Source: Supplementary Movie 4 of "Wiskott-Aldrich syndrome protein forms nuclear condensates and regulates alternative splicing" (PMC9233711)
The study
The authors study what the Wiskott-Aldrich syndrome protein (WASP), an actin nucleation factor, does in the nucleus, using patient and knockout stem cell models, blood cells and a light-controlled version of WASP.

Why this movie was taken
It is part of the live-imaging tests of light-activated WASP. Human HEK293 cells (the line given for these experiments) express optoWASP: full-length wild-type WASP joined to mCherry and Cry2, a protein module that self-associates under blue light, with a nuclear localization signal. Red is mCherry, so it shows where optoWASP is. Blue light (488 nm) activates the construct. Confocal imaging, 37 °C; a single panel showing a small cropped region. No other structure is labelled. The printed clock runs from 00:00:00 to 00:09:20, read as h:min:s; with 57 frames this is about 10 s per frame. Scale bar 1 µm. It is not stated how long before the first frame the blue light began.

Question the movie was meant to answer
How does the optoWASP signal behave over time after blue-light activation?

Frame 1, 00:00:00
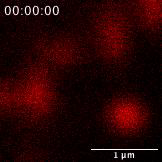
The system is optoWASP, a light-controlled form of WASP that a nuclear localization signal directs into the nucleus of HEK293 cells, so this roughly 2.4 µm crop is probably nucleoplasm, although no nuclear marker confirms it. WASP-family proteins are held autoinhibited until Cdc42 and phosphoinositides open them and free the C-terminal VCA region for Arp2/3-dependent actin nucleation (shown for the relative N-WASP, PMC11720165). Blue light makes the Cry2 modules self-associate, raising local WASP concentration and valency. Cry2 is probably not the only driver: in the study's companion movies, full-length optoWASP turns from diffuse to clustered within about 6 s, whereas Cry2 fusions carrying only WASP's N-terminal or only its C-terminal disordered region stay largely diffuse for 2–4 min. The question here is whether assemblies stay fixed, like solid aggregates, or move and fuse, like liquid condensates.

OptoWASP is already unevenly distributed at clock zero: mCherry is concentrated in one compact, rounded focus, about 0.45 µm wide at half its peak brightness, while several dimmer, broader patches lie around it and the space between is nearly empty of signal. Clustering has therefore probably begun under earlier blue light, though some foci could predate activation. The dim patches may be smaller or looser assemblies, or clusters out of focus. The round outline fits a droplet shaped by surface tension, but at a size near the optical limit blur also rounds objects, so one frame cannot establish liquidity.

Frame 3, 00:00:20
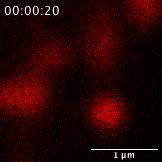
The optoWASP assemblies keep their identities while moving within what is probably nucleoplasm. All of them shift the same way over 20 s, by roughly 0.1–0.3 µm, and that shared part most likely reflects movement or rotation of the nucleus, or stage drift, rather than transport of each cluster. On top of it lies relative motion: the bright focus travels furthest, in two similar steps, and its separation from the elongated dim patch falls from about 1.2 to 1.0 µm. The assemblies are therefore not locked in one rigid scaffold; confined diffusion through chromatin or nuclear flow could explain this.

The left-hand assembly becomes brighter and more compact, and its two lobes now look like one broad body. Neighbouring clusters may be coalescing or recruiting more optoWASP, but a cluster rising into the focal plane or drifting into the crop would look similar. The bright focus stays compact, with no clear growth.

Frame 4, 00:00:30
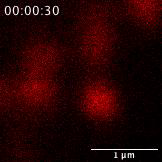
The optoWASP assemblies now move in different directions, so drift or nuclear movement alone no longer explains their motion. The bright focus moves about 0.23 µm, roughly twice as far as the elongated dim patch, and partly toward it, so their separation falls from about 1.0 to 0.87 µm, while the assembly at the crop's upper corner barely moves. On the left, the large body and its dimmer neighbour shift toward each other until no clear trough of mCherry signal separates them. Steps this size in 10 s would fit slow, confined movement through chromatin.

The left-hand bridge could be early coalescence, but close, blurred clusters also overlap optically, and there is no single rounded product yet. The left body has dimmed, so its earlier brightening was probably largely a focus change rather than lasting recruitment or coalescence; loss of optoWASP or spreading is also possible. The bright focus stays compact and round despite moving, without clear growth.

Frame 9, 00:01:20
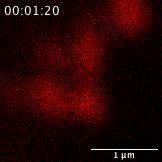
The bright optoWASP focus comes close to two neighbours at once, the first plausible step toward fusion. It and the left body close from about 0.97 to 0.55 µm, mostly over the last 30 s and with the largest step in the final 10 s, when mCherry signal fills the gap between them. Meanwhile it approaches the elongated upper patch, from about 0.87 to 0.7 µm by 0:50, and stays there with faint signal between them. In both pairs two peaks remain, so this may be early necking, tethering or simply overlapping blur. Random encounter within confining chromatin could produce the approaches; directed transport is not needed.

The left-hand bridge has not produced lasting coalescence: the dim neighbour links toward the elongated patch at 0:50, aligns with the left body again around 1:00, and by 1:20 lies closer to the elongated patch, about 0.6 µm from the left body. Contacts here form and reverse within tens of seconds.

The bright focus has dimmed by about 15% and lost its crisp outline, while the left body ends about as bright as at 0:30. Loss of focus or of optoWASP could explain the dimming. Uniform bleaching is unlikely, since the corner assembly, now farther into the crop, looks bright and round.

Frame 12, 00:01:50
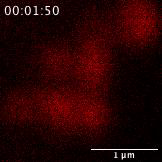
The two lower optoWASP assemblies stay in contact but do not finish fusing. The left body and the former bright focus close slightly further, from about 0.55 to 0.45 µm, and share a continuous band of mCherry signal. At 1:40 they blur into one dim, broad mass, yet two peaks are distinguishable again at 1:50, so that was not completed coalescence. A simple low-viscosity droplet pair this small would be expected to round up within seconds. Persistent peaks therefore suggest slow relaxation from viscous or gel-like material, restraint by chromatin or possibly actin, or clusters that merely overlap in projection.

The upper pair, the elongated patch and its dim neighbour, joins at 1:40 and brightens slightly as the lower pair fades, then largely separates. Opposite, reversible changes probably reflect focal tilt or brief contact rather than transfer of optoWASP. All assemblies also shift roughly 0.15–0.25 µm in broadly the same direction, so much of the movement is again probably nuclear motion or drift.

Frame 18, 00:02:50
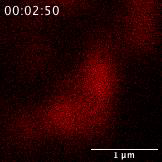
The optoWASP assemblies rearrange from two loosely separate pairs into one curved chain. In the lower pair, the former bright focus loses its own peak from about 2:10 and persists only as a shoulder on the left body. This could be coalescence, but loss of focus or redistribution into the arc would look similar. The elongated upper patch fades to 2:00–2:10, then brightens from 2:20 to well above its earlier level. Its mCherry signal reaches down to that shoulder by 2:40–2:50.

The link forms together with a modest approach: the upper and left peaks close from about 0.8 µm at 1:50 to 0.6–0.7 µm at 2:40–2:50, and the trough between them fills from about half to three quarters of the weaker peak. Continuous signal without rounding fits sticky, slowly relaxing assemblies, perhaps confined to a channel between chromatin domains or restrained by actin, though neither is labelled; blurred overlap remains possible.

At 2:20–2:30 a faint band also reaches from the upper patch toward the corner assembly, but the gap there widens from 0.9 to nearly 1.2 µm and the link weakens, so that contact is not kept. The dim upper neighbour fades by 2:20 and the corner assembly dims later. Since the upper patch brightens meanwhile, focal tilt or optoWASP redistribution is likelier than uniform bleaching.

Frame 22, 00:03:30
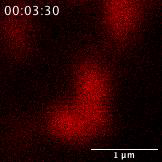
The linked optoWASP assemblies hold together as one continuous body but still do not round up. mCherry fills the bend between the upper and lower lobes throughout these 40 s, and by 3:30 the junction is brighter and the arc more compact and elbow-shaped. The two peaks mostly fluctuate around 0.6–0.7 µm apart, slightly closer than before, so this is a persistent connection without completed merging. Its persistence favours real contact over chance optical overlap, though blur still cannot be excluded. A viscous or gel-like material, or constraint by the surroundings, would probably relax this slowly.

The corner assembly moves about 0.35 µm, brightening as it goes, while the lobes move less and mostly in a different direction. This relative motion suggests the assemblies are not fixed in a rigid framework. A separate patch at the opposite upper corner also becomes clearer from 3:00. The arc and both upper patches brighten, which could reflect further light-driven recruitment of optoWASP or a shift in focus, and argues against net bleaching dominating.

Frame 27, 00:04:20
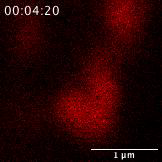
The joined optoWASP assemblies draw closer to a single mass, with relaxation spread over tens of seconds and still incomplete. The upper lobe still has its own peak at 3:40 but by 3:50 becomes a dimmer arm, while mCherry spreads from the left of the lower body through the bend. By 4:20 the base is broad, the inner notch is shallower, and the brightest parts of the arm and base lie about 0.45 µm apart, down from 0.6 µm. The whole arc shortens from about 1.2 to 1.1 µm and becomes less elongated. This fits viscous coalescence, with material flowing or exchanging into the junction and reducing surface area. However, the arm dims as the base broadens, so rotation of an elongated, rigid cluster out of focus could look similar.

A faint tail now points from the arm toward the corner assembly, but that assembly keeps its own peak, so there is no clear second fusion. In the last 10 s the arc and corner assembly shift roughly 0.1–0.2 µm the same way, probably nuclear movement or drift. The patch at the opposite upper corner fades, likely by leaving focus or losing optoWASP.

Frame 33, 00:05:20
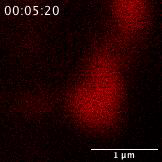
The joined optoWASP assemblies become one compact body, the strongest sign so far of liquid-like coalescence. The elbow persists through 4:40, then the notch between arm and base fills and the left end of the base draws in. By 5:00–5:10 the mass is pear-shaped, and by 5:20 it is an elongated oval with no separate lobes, about 1.1 by 0.67 µm; its width has fallen by roughly 0.1 µm while its length has hardly changed. Surface tension smoothing the boundary would remove the concave notch first and leave rounding for later. Because the notch fills while the body stays bright, rotation of a rigid cluster out of focus is now less likely, though not excluded. Taking more than two minutes after the chain formed implies viscous or viscoelastic material, or resistance from surrounding chromatin.

A dim tail still points toward the corner assembly, perhaps a tether or blurred overlap. That assembly dims around 4:40–4:50, recovers, and moves partly out of the crop without fusing, so its fluctuation probably reflects focus.

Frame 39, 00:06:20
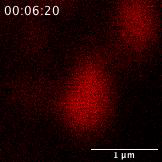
The coalesced optoWASP body stays as one mass for the full minute, which strengthens the case for real fusion: clusters that only overlapped in projection would probably have shown separate peaks again as they moved. Rounding has only begun. The upper end narrows into a pear shape at 5:30–5:40, when the body is longest, about 1.2 µm and 1.8 times as long as wide. By 6:20 it has shortened to about 1.0 by 0.65 µm, a ratio near 1.5, with its outline varying between pear and tilted oval. Slow viscoelastic relaxation fits this stepwise order, notch first and length later; slight rotation or confinement by chromatin could also shape it.

The corner assembly moves back into the crop but remains roughly 1.2–1.4 µm away. The faint mCherry link between them persists through 6:10 and is weaker at 6:20, without drawing them together, so it is probably a weak tether, dilute optoWASP or overlapping blur. In the last 10 s the corner assembly shifts about 0.1–0.15 µm while the merged body barely moves, so they still move independently.

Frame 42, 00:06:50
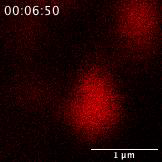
The fused optoWASP body remains one cohesive mass and keeps rounding slowly. Over 30 s it shortens slightly, from about 1.0 to 0.96 µm, and widens from about 0.65 to 0.7 µm, so its length-to-width ratio falls from about 1.5 to 1.3, although the upper end still tapers. Shortening while widening is what surface tension does to a viscous droplet, more than tilting alone would. The change is close to the variation between single frames, so it needs to continue. Its peak brightness rises by about 15%, which could reflect compaction, optoWASP recruitment or better focus.

The corner assembly stays separate. Both bodies first shift the same way for 20 s, consistent with nuclear motion or drift, but in the last 10 s the corner assembly moves back about 0.1 µm while the fused body hardly moves. Their separation grows slightly, from about 1.35 to 1.45 µm, and the faint mCherry link, still present at 6:30, is much weaker by 6:50. A strong tether between them is now less likely; dilute optoWASP or overlapping blur explains the link better.

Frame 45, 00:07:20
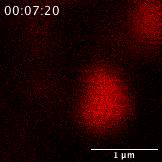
The fused optoWASP body keeps its identity as one mass, and its rounding pauses. It varies between a smoother oval at 7:00 and a broader base at 7:10, and at 7:20 is a blunt oval about 0.95 by 0.7 µm, the same size as at 6:50, with its once-tapered upper end fuller. Because the outline varies between frames by more than it changes overall, no net relaxation can be claimed for these 30 s. No lobes reappear two minutes after the mass became compact, which further supports true coalescence over chance overlap.

The fused body and the corner assembly shift together by roughly 0.15 µm, mostly after 7:00, and stay about 1.4 µm apart. Shared motion without approach points to nuclear movement or drift rather than attraction between them. The corner assembly, partly leaving the crop, therefore offers no evidence of a second fusion. The fused body holds its raised brightness, so neither bleaching nor disassembly is dominating.

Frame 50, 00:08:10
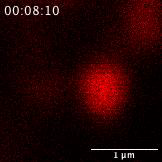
The fused optoWASP body comes closest yet to the round shape expected of a relaxed droplet. It is an elongated oval at 7:30–7:40, about 1.5 times as long as wide, then shortens step by step from about 0.96 to 0.90, 0.88 and 0.83 µm. By 8:10 it is about 0.83 by 0.7 µm, a ratio near 1.2. Surface tension continuing a slow, viscous coalescence would explain this, and it weakens my earlier suggestion that chromatin confinement was holding the pear shape.

The shortening is spread over the last 40 s rather than one frame, but the body ends no wider than at 7:20. Its peak mCherry signal rises by about 15% while its summed signal stays roughly level, so the same optoWASP occupies a smaller outline. Compaction could do this, but so could an elongated body tilting toward the optical axis, so this rounding needs to persist.

The corner assembly dims from 7:30 while the fused body stays bright, which suggests focus or local loss of optoWASP rather than uniform bleaching. Their separation drops from about 1.4 to 1.2 µm, mainly because the fused body moves, but they remain separate.

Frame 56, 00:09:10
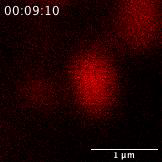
The fused optoWASP body gives back part of its rounding but keeps most of it. At 8:20 it lengthens again to about 0.9 µm, and it stays a tilted oval of roughly 0.84–0.91 by 0.63–0.7 µm through 9:10. The extreme near-round shape of 8:10 was therefore brief, probably a tilt, focus change or fluctuation. Yet the body remains shorter than at 7:20, when it was about 0.95 µm, and well below the 1.1–1.2 µm it measured soon after compacting. Its length-to-width ratio is now 1.2–1.4, against about 1.8 then. Slow, fluctuating relaxation of viscous or viscoelastic material explains this; confinement by chromatin may keep the remaining elongation. The mass shows no separate lobes almost four minutes after compacting, so coalescence remains the best reading.

The corner assembly brightens at 8:30–9:00 and then dims, while the fused body's peak changes little, so focus probably explains this better than transfer of optoWASP. A very faint patch beside the fused body, opposite the corner assembly, brightens from 8:40. Fused body and corner assembly shift the same way late in the interval, probably with the nucleus or stage, and stay roughly 1.1–1.3 µm apart without fusing.

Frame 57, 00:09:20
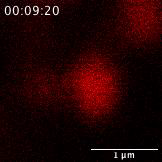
The fused optoWASP body ends the movie as one cohesive mass, with no second fusion and no return to separate lobes. Over these 10 s its peak mCherry signal dims by about 9% and its upper end fades, leaving a broader centre, about 0.86 by 0.69 µm. That is among its rounder shapes, though still not a clear sphere. The body and the corner assembly each shift by just under 0.1 µm, and their gap widens from about 1.15 to 1.3 µm; small, confined motion explains this.

A weak shoulder links the body to a faint patch beside it, which has been brightening for about 40 s. This could be dilute optoWASP gathering, or a cluster rising toward focus and overlapping in blur; it is too faint to count as a new contact.

Overall, the movie supports slow, viscous coalescence of light-induced optoWASP assemblies: joining, then smoothing of the notch, then gradual, incomplete rounding. It does not show whether molecules exchange inside them, or whether they nucleate actin, since actin is unlabelled.

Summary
Blue light makes the Cry2 modules of optoWASP self-associate, concentrating WASP into assemblies, here probably in HEK293 nucleoplasm. WASP itself probably contributes: in the companion movies full-length optoWASP clusters within about 6 s, while Cry2 fusions with only the N- or C-terminal disordered region stay largely diffuse. At 0:00 optoWASP already forms one compact focus and several dimmer patches, so assembly began before the movie. The assemblies then move both together, probably with the nucleus or stage, and relative to one another. By 1:20–1:50 the bright focus touches or overlaps the left body and lies close to the upper elongated patch. By 2:50 the three form a curved chain, which becomes an elbow by 3:30. Its notch fills between 4:20 and 5:20, leaving one compact body. That body stays cohesive to 9:20 and slowly rounds: from about 1.1–1.2 µm long and 1.8 times as long as wide at 5:30–5:40, to about 0.85–0.9 µm and a ratio of 1.2–1.4 after 8:20. The near-round extreme at 8:10 is brief. The corner assembly never fuses with it. Slow, viscous coalescence explains this best, with material properties, chromatin or actin possibly limiting its speed.

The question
The movie answers this partly. After activation, optoWASP signal is concentrated in mobile assemblies that meet, join and merge into one body over several minutes, which fits the authors' own label for this movie, droplet fusion. The approach is visible at 0:00–1:50, the chain and elbow at 2:50–4:20, notch filling at 4:40–5:20, and gradual shortening from 5:40 to 8:10, mostly retained to 9:20. The single mass at 7:20 and 9:20 argues against chance overlap. During the shortening its summed signal stays roughly level as its peak rises, so optoWASP becomes packed into a smaller outline. This is liquid-like behaviour, but slow and incompletely round, so viscoelastic or partly set material remains possible. An elongated body tilting toward the optical axis could also look shorter and brighter, and blur limits certainty, because the objects are near optical resolution. The movie does not show initial assembly, molecular exchange, reversibility in the dark, or actin nucleation, and it follows only one region.

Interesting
Coalescence takes about 2.5 minutes from chain to compact body, and rounding about as long again. High viscosity, actin made by WASP, or chromatin confinement could slow it; simulations of nucleoli find that chromatin retards droplet coalescence (PMC8613291). I am fairly sure of the slowness, unsure of the cause. FRAP, actin and chromatin labels, Arp2/3 inhibition and a VCA-deleted optoWASP would separate these.

Contact does not always lead to fusion. The left-hand bridge at 0:30 and upper-pair contact at 1:40 reverse, and the corner assembly stays separate despite faint links at 2:20–2:30 and from about 4:20 to 6:30. Chromatin barriers or differing surface properties could select which assemblies fuse. Confidence is low, since blur mimics contact; fast super-resolution z-stacks with labelled DNA would help.

Coarsening probably goes beyond this crop. In the companion whole-nucleus optoWASP movie, detected clusters fall from about 90 to 70 between roughly 0:30 and 2:30 while their mean area grows by about 60%. Fusion or transfer of optoWASP from small to large assemblies would both do this; moderate confidence, since it is one focal plane of one cell. Here the dim patches around the fused body mostly fade, but one brightens again after 8:40, so focus matters. Whole-nucleus volumes with photobleaching correction would test conservation.

